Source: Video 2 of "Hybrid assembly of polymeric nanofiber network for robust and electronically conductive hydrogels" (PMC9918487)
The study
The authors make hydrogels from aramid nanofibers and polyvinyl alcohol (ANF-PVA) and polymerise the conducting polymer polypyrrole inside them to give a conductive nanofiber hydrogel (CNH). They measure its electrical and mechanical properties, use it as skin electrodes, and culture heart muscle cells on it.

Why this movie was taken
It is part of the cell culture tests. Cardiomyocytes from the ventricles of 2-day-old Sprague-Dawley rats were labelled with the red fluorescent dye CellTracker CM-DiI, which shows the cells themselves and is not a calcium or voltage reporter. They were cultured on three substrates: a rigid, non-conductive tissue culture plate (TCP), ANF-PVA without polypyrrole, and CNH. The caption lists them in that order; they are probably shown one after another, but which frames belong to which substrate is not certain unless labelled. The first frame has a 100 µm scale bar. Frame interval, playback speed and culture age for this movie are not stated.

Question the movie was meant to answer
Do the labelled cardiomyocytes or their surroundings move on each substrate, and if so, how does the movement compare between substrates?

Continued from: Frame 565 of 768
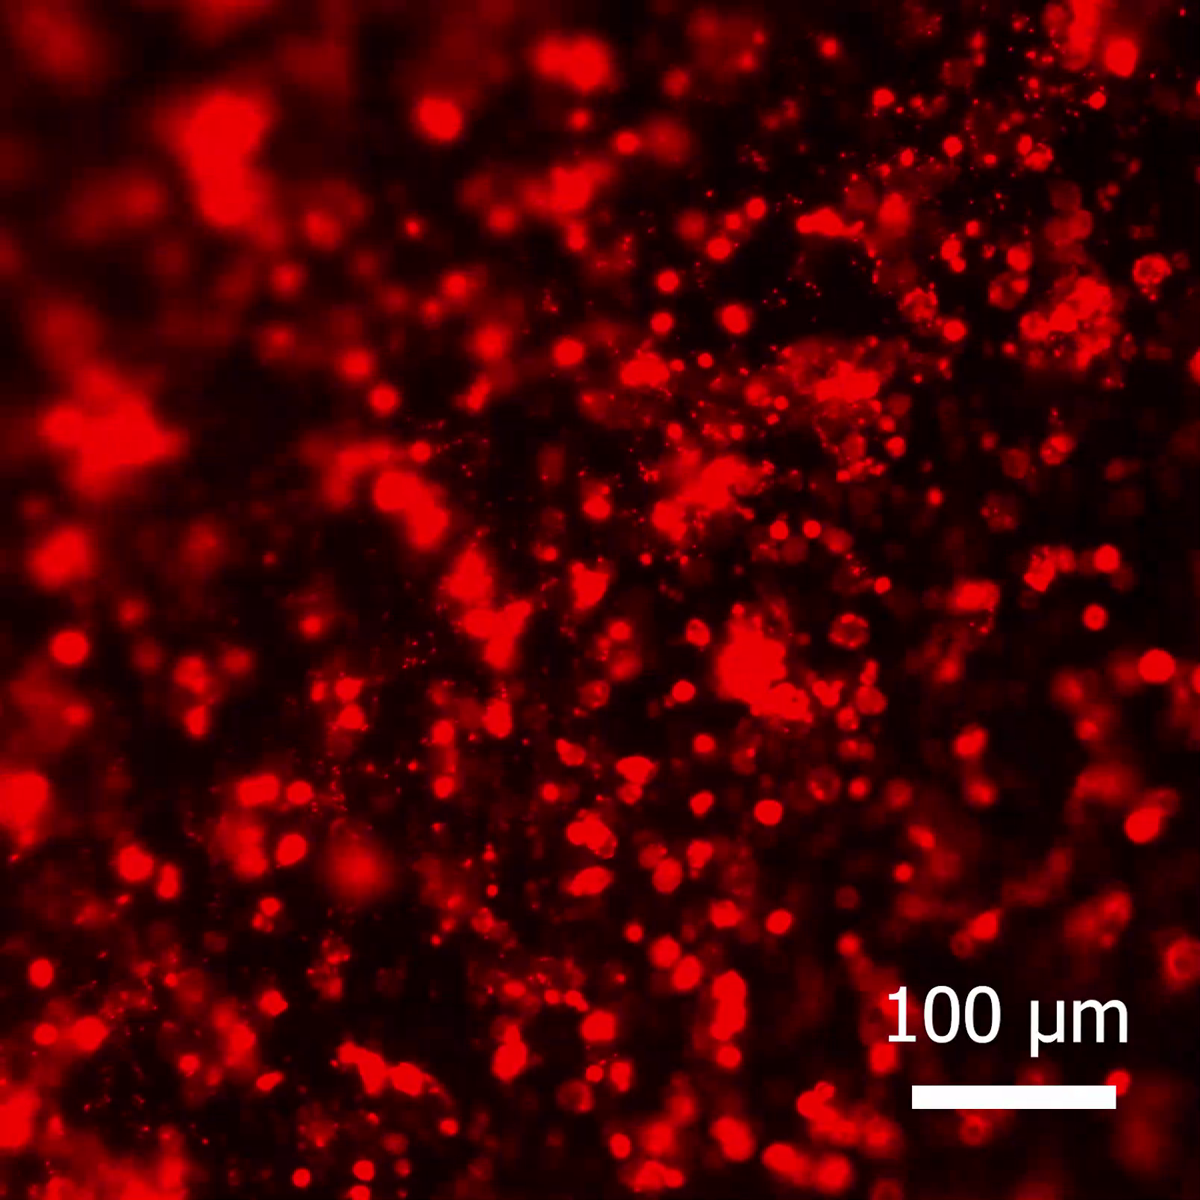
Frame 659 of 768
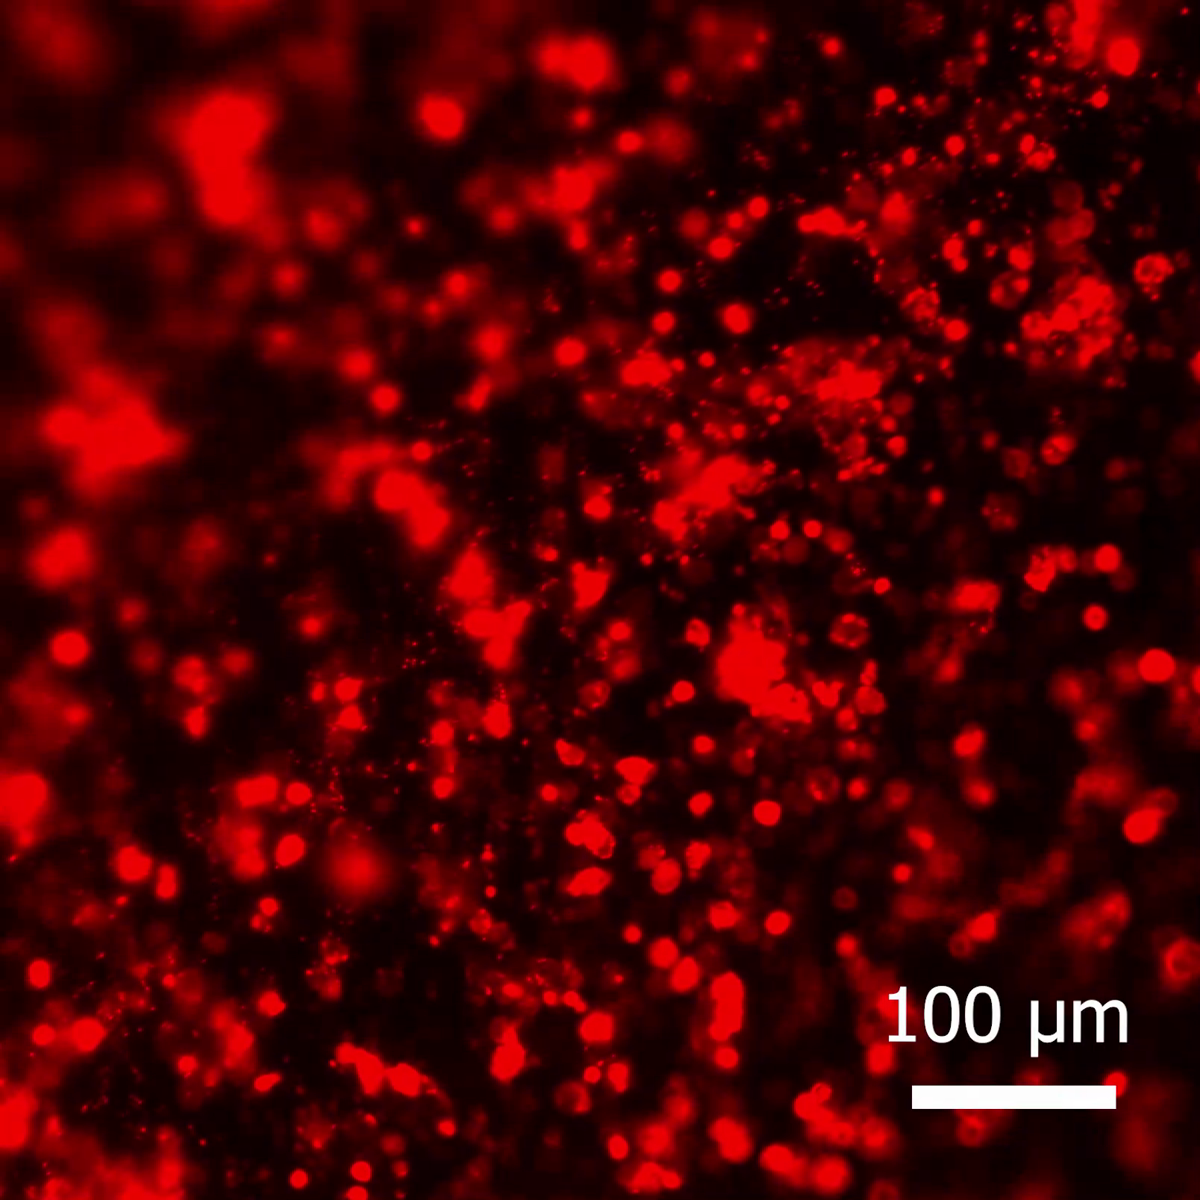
The CNH layer goes on with both movements. The whole field still swings by about 1.4 µm along one line about every 10 frames, upper cells ahead of lower ones. That delay explains why the upper cells here sit to one side, the lower cells to the other and the central clump in between: they were caught at different phases of the same swing. The opposed offsets are thus not evidence of a stretched or sheared gel. They could come from a wave crossing the gel, or from vibration recorded line by line.

The better sign of muscle is the smaller, local twitching, which persists about every 8 frames in patches scattered among the cells, mostly about 0.5 µm and pointing in different directions. Because it has its own period, it is not a by-product of the shared swing; cells electrically coupled as one tissue should not follow two unrelated rhythms, so at least one of the two is probably not local beating. The twitching patches keep nearly the same time across several hundred micrometres. That suggests coupling, but the label cannot say whether gap junctions, hidden cells, gel strain or polypyrrole carries it.

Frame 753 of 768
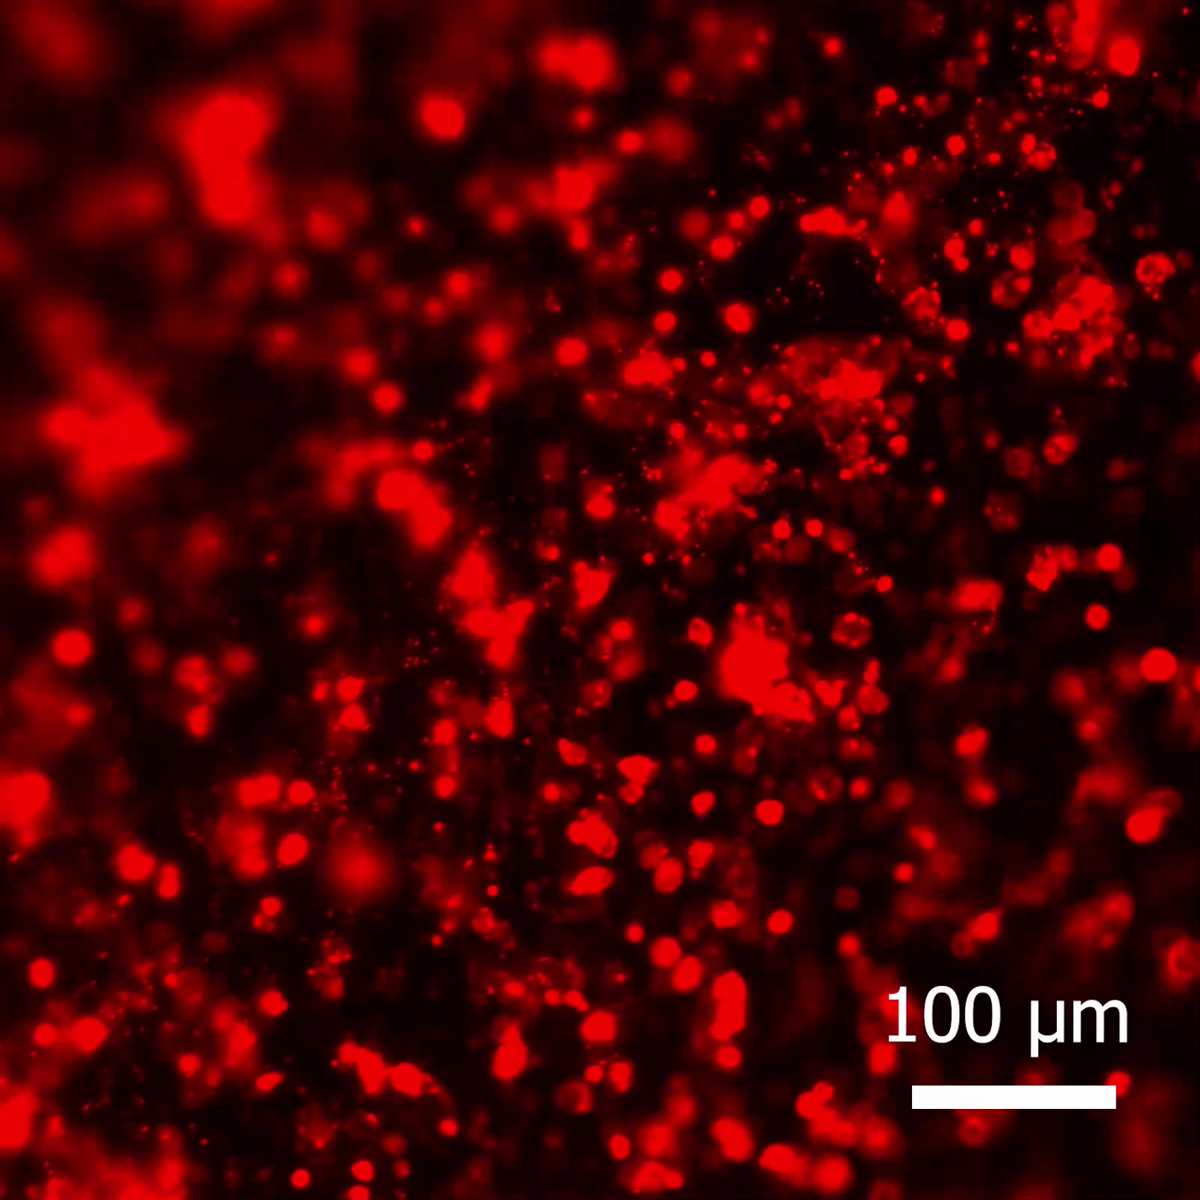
The crowded CNH cells keep cycling without fatigue or rearrangement. The shared swing of about 1.4 µm still repeats about every 10 frames with its upper-to-lower delay, so the displacement that most bodies show here is one phase of it rather than an early shift that held. It carries cells passively: neighbours keep their spacing and nothing gathers toward a point. Vibration remains a good explanation, and a gel carried by contraction outside the field a possible one.

The local twitches also persist, about every 8 frames and around 0.5 µm in the patches that show them. They are similar in size to those on the plate and smaller than the strokes of the ANF-PVA strand, although the dense rounded bodies and blur may hide the cells doing the work. CNH therefore has the most widespread motion, but not clearly the strongest contraction. More of the field moving together would support the idea that the conductive gel couples cells only if the shared swing were shown to be muscular. Matched density, calcium imaging or blockade of contraction would be needed for that.

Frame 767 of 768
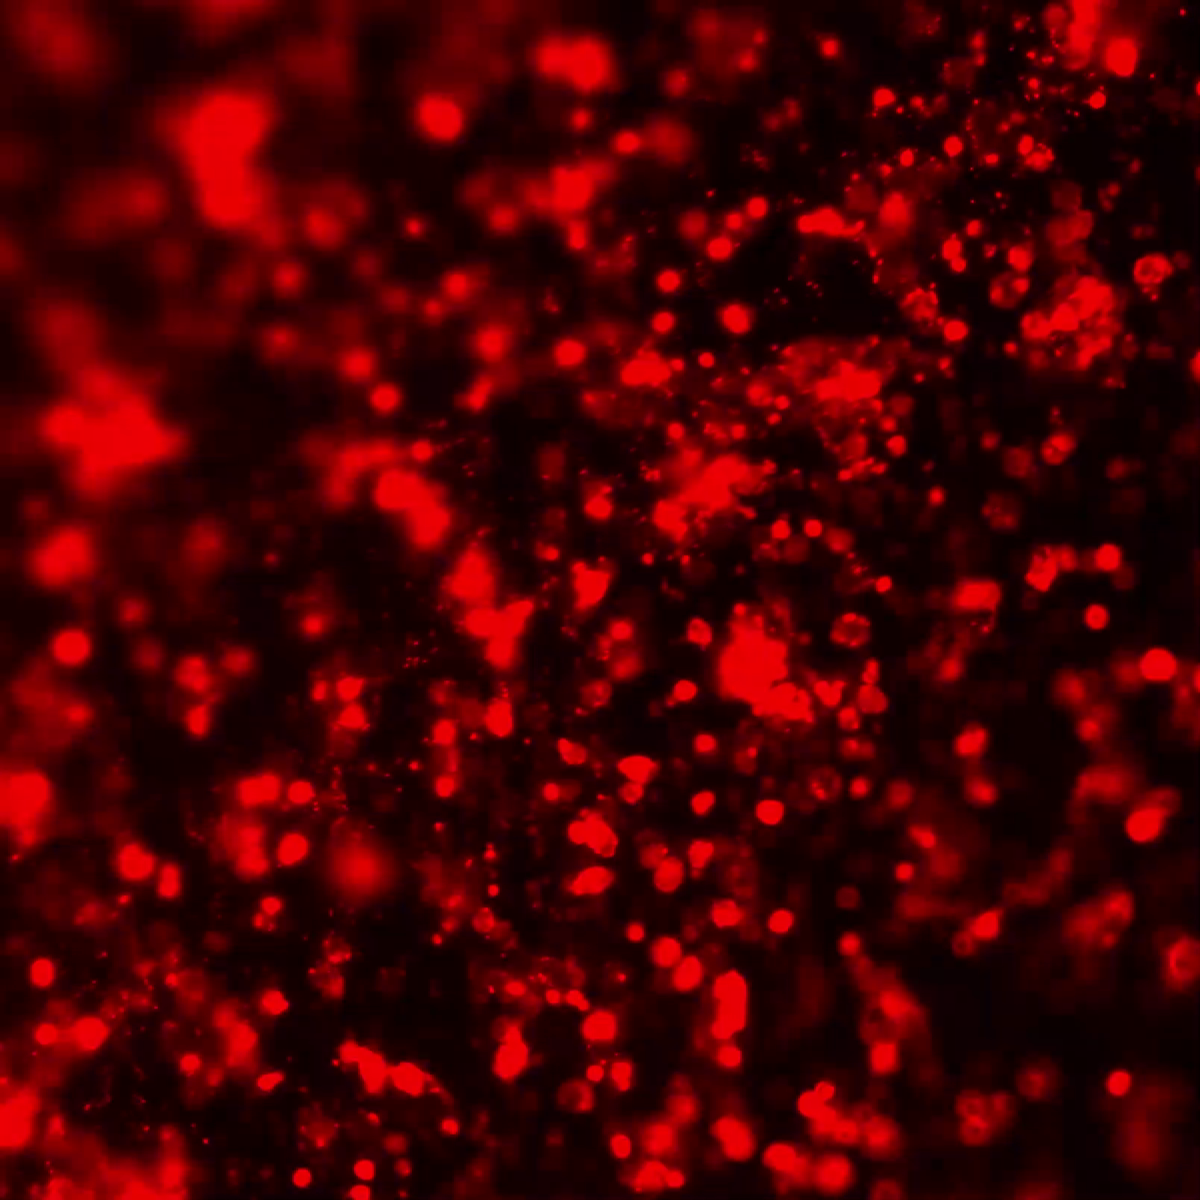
The CNH cells end the movie still cycling. Over this short stretch, a little more than one swing, the upper cells finish about 0.9 µm to one side and the lowest about 0.7 µm to the other, while the central clump hardly moves. This is the same delayed swing caught at two phases, upper cells leading, and not a lasting strain. Most of the upper offset arises in the last two frames, as expected for a brief stroke. Vibration recorded line by line could produce it, so it does not show that the gel is being sheared. The cells revealed as the scale bar disappears are not new arrivals.

All three cultures therefore contain rhythmic movement, but of different kinds: small local twitches on the plate, strong shortening of connected aggregates on ANF-PVA, and on CNH a field-wide swing with small local twitches beneath it. Beating is well supported on ANF-PVA and probable on the other two, while electrical coupling through polypyrrole remains untested by this label.

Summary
Ventricular cardiomyocytes turn calcium release into sarcomere shortening, pass force to the substrate through adhesions, and share excitation through gap junctions. CM-DiI shows only cell bodies and puncta. Times are frame numbers because the real interval is unknown.

Title cards name the three cultures: plate (card 1-15, cells 17-133), ANF-PVA (card 135-149, cells 151-445) and CNH (card 447-469, cells 471-767).

On the plate, mostly rounded cells keep their places, but scattered patches twitch about every 11 frames, typically 0.4 µm and at most 1-2 µm, in different directions. One blurred body drifts about 24 µm by frame 111 and rocks all the way.

On ANF-PVA, connected aggregates contract about every 8 frames by 1-2.5 µm. The long strand and neighbouring clusters beat together; the upper aggregate starts near one beat for two and ends near one for one.

On CNH, the crowded layer swings together by about 1.4 µm every 10 frames, upper cells leading. Smaller local twitches, about 0.5 µm every 8 frames, lie beneath. No culture shows an aligned muscle sheet.

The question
Yes, cells move rhythmically on all three substrates, but differently. ANF-PVA gives the largest and clearest contraction: parts of one strand and clump converge while isolated clumps stay still. The plate gives small local twitches. CNH gives the most widespread motion, but its shared swing has one axis and a delay exactly along the image rows, so vibration or passive carriage of the gel explains it as well as contraction does; its local twitches resemble those on the plate in size. The authors describe the movie as contraction. In their companion calcium movie, field-wide transients recur on CNH but not in the plate fields shown, which supports better coupling on CNH there, in other cultures. This movie alone does not show conductivity as the cause: density, clustering and magnification differ, one field per substrate is shown, and rates cannot be given per second or safely compared between clips. Movement was read from every second frame.

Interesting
First, the upper ANF-PVA aggregate goes from about 2:1 to nearly 1:1 with the strand, while the strand's rhythm slows only slightly. A weak cellular bridge that recovers slowly could pass only some impulses at first. I am confident of the rhythm and moderately so of the cause. Calcium or voltage imaging across the gap, with a gap-junction blocker, would test it.

Second, CNH cells show two unrelated periods. The 8-frame local twitches are probably contraction; the 10-frame shared swing may not be. A cell-free gel, beads in the gel and blebbistatin would separate vibration from muscle, and stiffness-matched gels without polypyrrole would test conductivity.

Third, cells on ANF-PVA cluster into strands, whereas those in the other cultures are mostly separate. Weak binding to PVA makes other cells clump (PMC11433135), and strands with free ends can shorten visibly, so clustering itself may enlarge the motion. Equal seeding, a fibronectin coating, and N-cadherin and vinculin staining would test it.

